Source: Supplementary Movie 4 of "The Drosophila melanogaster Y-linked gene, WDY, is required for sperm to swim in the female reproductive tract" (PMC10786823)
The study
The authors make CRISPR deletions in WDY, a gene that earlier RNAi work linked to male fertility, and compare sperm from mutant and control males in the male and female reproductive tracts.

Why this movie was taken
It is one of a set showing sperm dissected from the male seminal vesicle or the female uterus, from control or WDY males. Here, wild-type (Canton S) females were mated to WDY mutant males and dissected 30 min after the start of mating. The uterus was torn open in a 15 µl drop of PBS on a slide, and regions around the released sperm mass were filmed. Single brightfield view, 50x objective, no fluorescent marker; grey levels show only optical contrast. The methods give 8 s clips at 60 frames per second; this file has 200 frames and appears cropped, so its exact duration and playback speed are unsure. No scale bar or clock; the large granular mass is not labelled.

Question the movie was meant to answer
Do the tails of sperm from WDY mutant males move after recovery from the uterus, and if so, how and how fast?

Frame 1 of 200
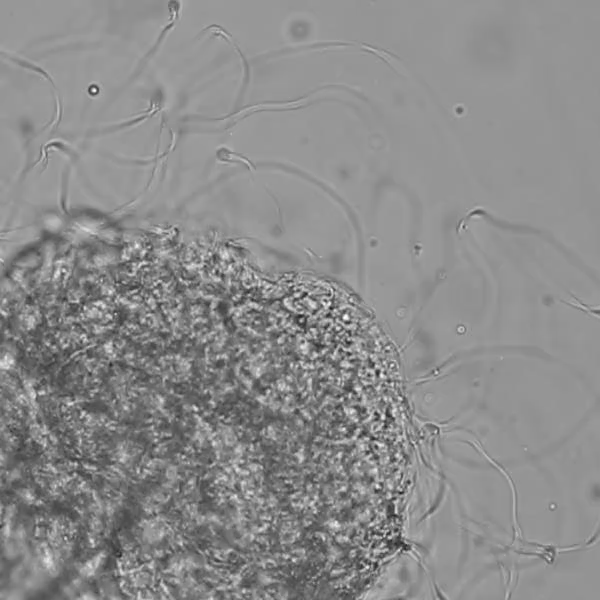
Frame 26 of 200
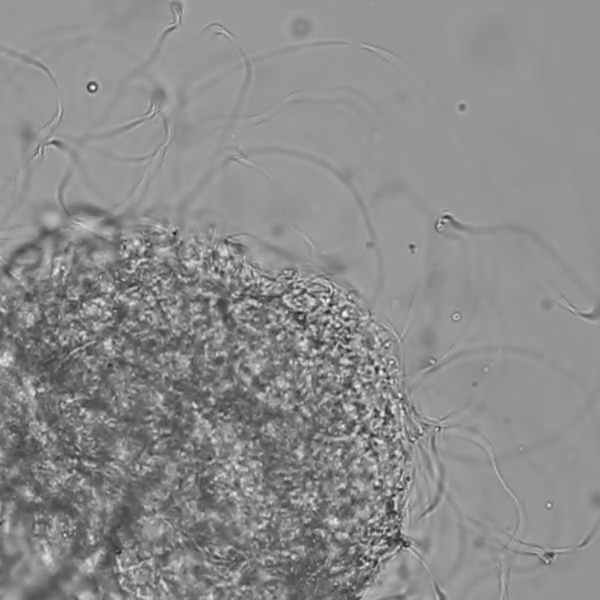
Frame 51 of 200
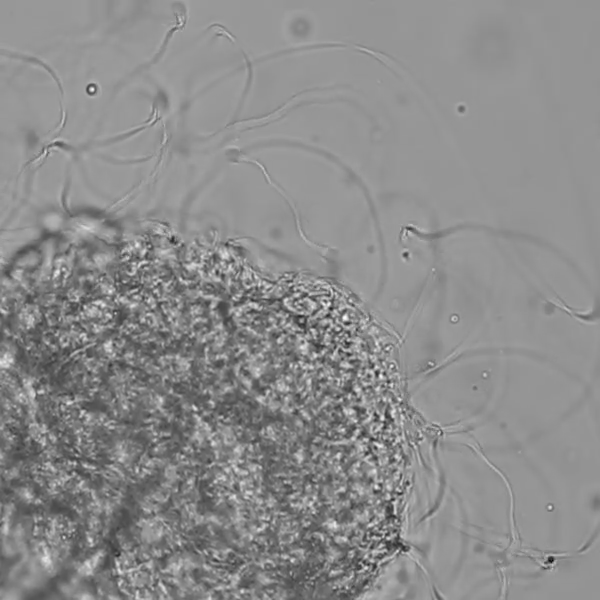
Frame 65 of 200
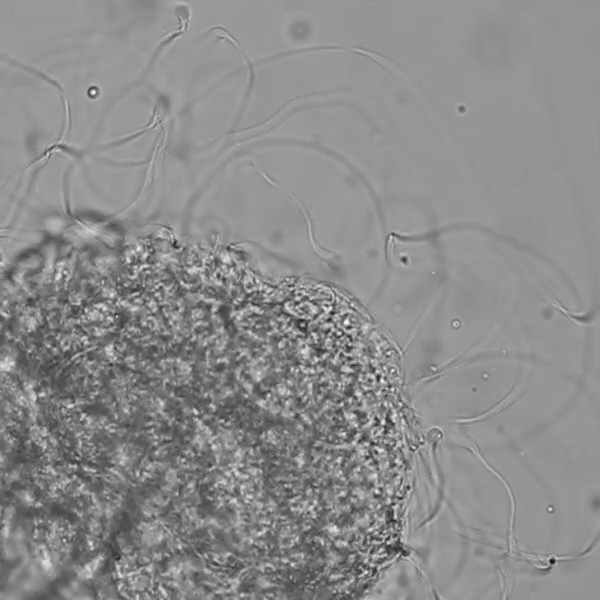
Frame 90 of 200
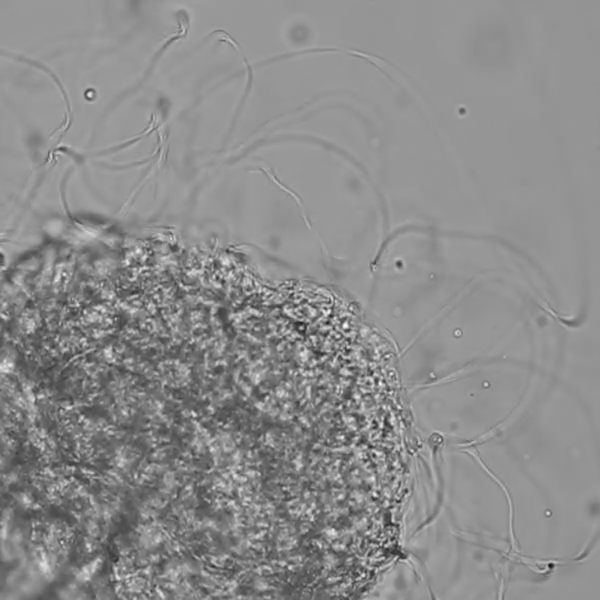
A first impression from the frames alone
WDY mutant folds cycle steadily but slowly in one place, about 12 frames against about 3.5 in the companion control clip. The lower-right fold alternates between a dark knob and an open loop throughout the clip, hardly changing place, and the notes follow each step through neighbouring frames. The folds in control uterine sperm were recorded at about 3.5 frames per cycle. A regular rhythm means the mutant motor still has a working oscillator, and a slow one suggests WDY sets bend turnover rather than force generation itself. Slow bending at the fold is a plausible reason for failure to reach storage, because in other work sperm motility contributes to entry. It is one clip per genotype, and a few mutant tails, such as the wavy one, match the control rate.

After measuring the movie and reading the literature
Some mutant sperm tail folds beat slowly
In one clip of sperm lacking the WDY gene, three of six tail folds cycled about five times a second and none fast, while four of seven folds in one control clip cycled 15 to 20 times a second, in line with the slower beating the authors already measured.

After mating, fly sperm show sharp folds in their long tails. The first reader saw folds in WDY mutant sperm cycling every 12 frames, against about 3.5 in control sperm. The main limit comes first: there is one uterine clip per genotype, folds were chosen by eye, and not every fold fits.

In the mutant clip, 3 of 6 folds cycle at about 12 frames through the whole clip. The other 3 of 6 give no steady rhythm, and none is fast. In the control clip, 4 of 7 folds cycle every 3-4 frames, one takes about 7, and two show only weak slow lags. The stated rates are therefore real for the folds named, but the contrast is a tendency and not a rule. Smooth tails overlap too: stretches of mutant tail run at 15-19 Hz, one wavy mutant tail appears to repeat about every 3 frames by eye, and a control tail bends every 12.

No frames are duplicated, the mutant folds drift in relative phase, and the mass has no 5 Hz peak. Two drifting particles did carry some power near 5 Hz, so the debris check is not clean, though neither peaks there.

At 60 frames per second, 12 frames is 5 Hz and 3.5 is 17 Hz. The paper already reports the slowing: the fastest uterine WDY tails average 7.0 Hz and controls 13.1 Hz, plotted in Fig. 3b, with these movies cited. It also says that mutant tails beat in place and links slow beating to failed swimming and storage, and that every mass contains a range of rates. What remains is only that the slowing can be seen at some folds.

The proposal that WDY sets bend turnover rather than force is untested. A slow rhythm fits fewer active motors, higher load, poor energy supply or altered calcium equally well, and none was measured. Load is a serious partial rival, because bundled tails run at 4-7 Hz in both genotypes.

The nearest other papers concern different genes. Sperm lacking Amo fail to speed up in the uterus and are not stored (PMC3098850). Sheepish sperm keep a characteristic uterine bend yet are seldom stored (PMC5765343).

Whether WDY loss slows every tail or leaves more tails in a slow state is open, but Fig. 3b looks like one shifted spread, and two clips cannot decide.

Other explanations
1) Load or entanglement: slow tails are tied to the mass or to one another. For: slow control tail, 4-7 Hz bundles in both genotypes, and fast mutant segments elsewhere; the paper excludes entangled tails. Against: it does not by itself explain the published genotype difference. 0.15 as main cause, about 0.35 as contributor; not separated by any test here.
2) Choice of folds: slow mutant and fast control examples were picked. For: only 3 of 6 and 4 of 7 fit. Against: 0 of 6 mutant folds were fast. 0.07 as whole cause.
3) Different export rates. Against: slow and fast tails coexist in each clip and no frames are duplicated. The true rate of the files cannot be read from the images. 0.02.
4) Vibration or focus pulsing. Against: relative phase drift and no 5 Hz peak in mass shift; debris test not clean. 0.01.

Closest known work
PMC10786823 (opened; source): same genotypes, site and movies, same direction of change, n = 67 WDY and 97 control uterine tails by the Fig. 3 legend; left over is only that the slowing is visible at some sharp folds. PMC5765343, sheepish (opened in passages): control uterine sperm 15.0 Hz against 6.0 Hz in the seminal vesicle, and a 'characteristic flagellum bend' in uterine sperm of both genotypes; different gene, no fold cycle time in the passages read. PMC3098850, Amo (opened in passages): amo sperm do not raise beat frequency in the uterus and are not stored; different gene. PMC9915733 (preprint of the source; abstract only): same result.

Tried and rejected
My first draft said most measured control folds were fast and 3 of 3 clear mutant folds slow; that left out folds that did not fit, so all 13 boxes were rescored in 50-frame windows and the claim was narrowed. Pixel spectra without a strong high-pass were dominated by drift. Pixel-area histograms were dropped as a genotype statistic because the mass and bundles supply most pixels. The wavy tail's rate was not recovered from its box. Vibration and duplicate frames judged unlikely, with a debris test that was not clean. Searches for fold cycling or double waves in insect sperm found nothing directly relevant.

